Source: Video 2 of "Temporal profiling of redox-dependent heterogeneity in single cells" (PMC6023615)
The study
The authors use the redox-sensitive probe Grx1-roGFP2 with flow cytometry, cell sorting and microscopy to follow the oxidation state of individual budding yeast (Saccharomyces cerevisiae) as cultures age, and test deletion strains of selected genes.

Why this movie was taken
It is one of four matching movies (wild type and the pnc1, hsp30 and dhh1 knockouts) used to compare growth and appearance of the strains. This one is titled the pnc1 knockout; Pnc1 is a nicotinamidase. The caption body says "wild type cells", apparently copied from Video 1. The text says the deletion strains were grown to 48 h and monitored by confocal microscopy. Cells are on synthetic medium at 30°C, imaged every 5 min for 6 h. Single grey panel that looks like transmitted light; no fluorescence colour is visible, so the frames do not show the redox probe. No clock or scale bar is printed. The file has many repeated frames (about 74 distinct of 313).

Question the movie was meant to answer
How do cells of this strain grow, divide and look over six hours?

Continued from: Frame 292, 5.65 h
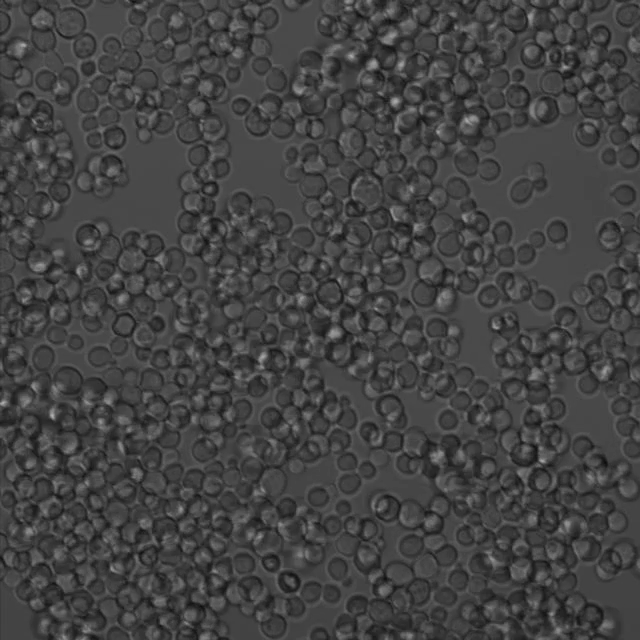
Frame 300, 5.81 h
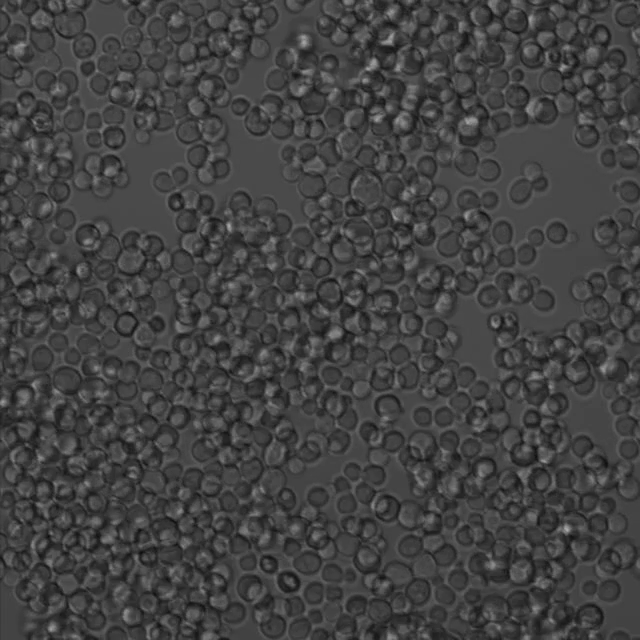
The cells at the right of the field strengthen the case that late-starting buds are real. The arrival at the right edge still carries its point on the same side after 10 minutes, now a clearer knob. The single cell in the neighbouring open space shows its projection again, this time on the outward side, as expected if a fixed bud turns with its mother. The joined pair above widens the bud beside its neck to about 70% of the upper partner's width, a modest but steady gain consistent with polarised wall delivery.

Mechanical rearrangement again outpaces growth. The chain bordering the left-hand open space breaks: a small dark cell shifts sideways by 5.73 h, and two cells lie in the space by 5.81 h, either released from the chain or newly arrived. Some contacts there were therefore weak, whereas the small pair farther down moves without parting. Cells also close the central gap too quickly for growth to explain it.

The granular giant and dark-rimmed single remain unbudded after nearly six hours. If the strain label holds, loss of Pnc1 permits budding, but not every cell cycles here; whether either differs from wild type needs the matching movie.

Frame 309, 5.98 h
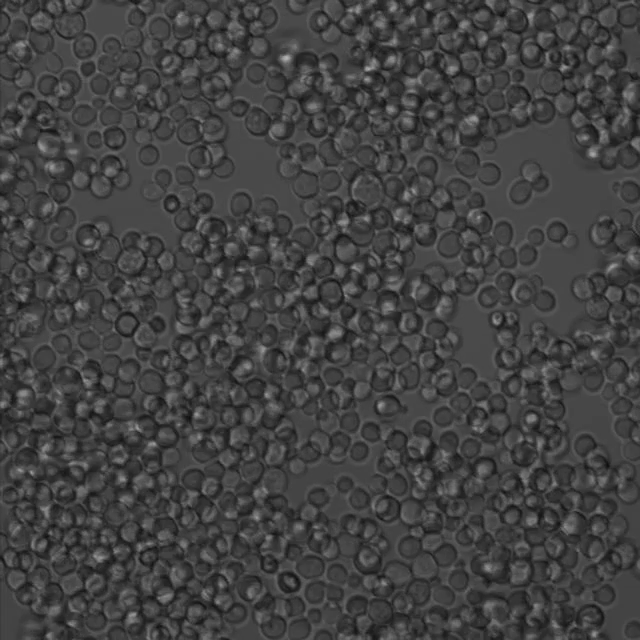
The cycling cells are still feeding young buds as the six hours end. In the right-hand open space, the single cell's outward projection is now a distinct small sphere on the same side, and the cell at the right edge keeps its knob. With little drift this time, both are convincing buds. The joined pair above has enlarged the bud beside its neck to about three-quarters of the upper partner's width; the partner stays pale but keeps its full outline, so it is tilted out of focus rather than shrinking. A rounded cell above the lower-central gap also shows a small side knob more clearly, probably another early bud.

Most of the larger change is again displacement: a stacked group gathers at the upper right within ten minutes, and lower-left cells reshuffle.

The granular giant and dark-rimmed single never visibly bud, which suggests lasting arrest or death, though no viability marker distinguishes them. If the title's strain is right, Pnc1 is dispensable for budding and probably for repeated cycling. Influx and stacking prevent a division rate, and the redox state remains unseen.

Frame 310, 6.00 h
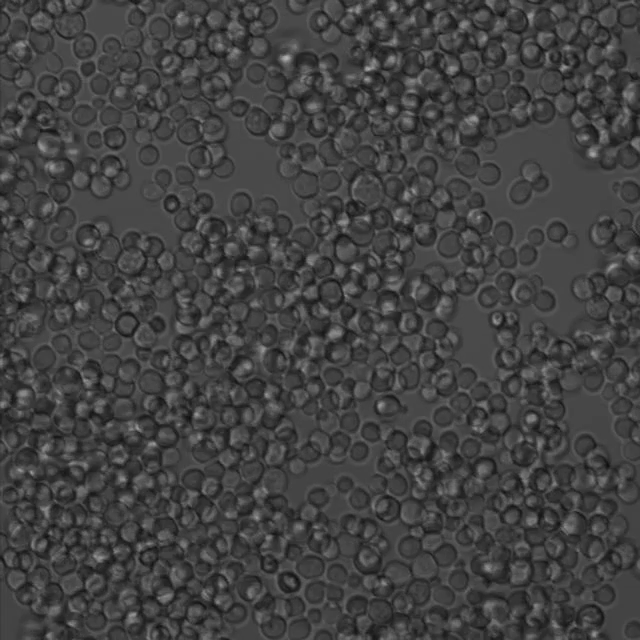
The cells show no visible change over this last minute or so: every bud, neck and neighbour contact matches the previous frame, including the small side knob on the rounded cell above the lower-central gap. Even the loose cells, which shifted within minutes earlier, have not moved, so this is most likely a repeat of the same exposure, given five-minute imaging and the many duplicated frames. The stillness therefore says nothing about whether growth or drifting has stopped.

The movie ends with young buds still attached, the right-hand single cell among them, so at least some cells had started new cycles late in the six hours. The granular giant and dark-rimmed single remain unbudded. If the strain label holds, budding does not require Pnc1, but whether its loss changes the rate or the quiet fraction needs the wild-type movie.

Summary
Budding yeast grow by directing secretion to one wall site. Cdc42 and actin are known to guide this, and the daughter usually needs a longer G1 to grow before budding [PMC2756959]. Some cells here cycle from the start: the upper mother's barely visible bud is a distinct sphere by 0.23 h and nearly neighbour-sized by 0.99 h, while mothers enlarge little. New buds keep appearing asynchronously, including on previously unbudded cells by 1.5 and 2.2 h. Second rounds follow. The cell beside the upper mother buds by 0.9 h and probably again at about 2.4 h, and an oval mother low in the field buds at about 1.5 h and again, beside the first neck, at 2.9 h. Young buds are still growing at 5.98 h. Others, including the granular giant, a dark-rimmed single and an unequal upper-left pair, show no clear budding, which fits quiescence, lasting arrest or death. The open field of 0.00 h becomes crowded and stacked by 6.00 h through growth plus fully formed cells settling in, clearest after 3 h.

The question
This movie answers it in large part. If the title's strain is right, cells lacking Pnc1 bud, enlarge buds and cycle repeatedly, with about 1.4–1.5 h between successive buds in two mothers. One wild-type mother in the matching movie rebuds after about 1.3 h, also beside the first neck. Cell-covered area rises about 1.5–1.65-fold by 3 h here, against about 1.4-fold in the wild-type movie and only 1.1–1.2-fold in the dhh1 movie, so there is no sign of slower growth without Pnc1. These are single, differently crowded fields with drifting arrivals, so a modest effect either way could be hidden. Most cells look smooth, round to oval, often with a vacuole-like outline. A non-budding minority with dark rims is present in the wild-type movie too, so it cannot be put down to losing Pnc1. Division is inferred, since septa and nuclei are unseen. The caption leaves the strain uncertain, and the redox state is not shown.

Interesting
First, the enlarged granular cell stays unbudded for six hours, yet its contents look smoother after an abrupt step at 4.82 h, when crowding neighbours press on it. The suddenness favours tilting or refocusing over slow ageing changes. Confidence is high that no bud is visible, moderate on the cause. Bud-scar staining, a vacuole dye and a viability dye with z-stacks would test this.

Second, the unequal upper-left pair keeps its size ratio for six hours while a single cell right beside it buds from about 1.4 h and builds a small cluster. The stall therefore lies in the pair rather than in the medium. Purified quiescent yeast are arrested in G1 [PMC4528334], so if the smaller cell is still an attached bud, ordinary quiescence fits poorly and damage or death fits better. Confidence in the stall is high, in its cause low. Nuclear and septin markers plus a viability dye would place it.

Third, the right-hand pair keeps its first daughter in contact while a probable new bud appears beside the neck at about 5.15 h and reaches about three-quarters of the daughter's width by 5.98 h. The oval mother does the same at 2.9 h, as does the wild-type mother, so delayed separation looks like normal behaviour here rather than a pnc1 defect. Septum digestion may lag behind the next Start, or the cells may simply adhere. Confidence is moderate. Septum staining and gentle sonication would distinguish these.

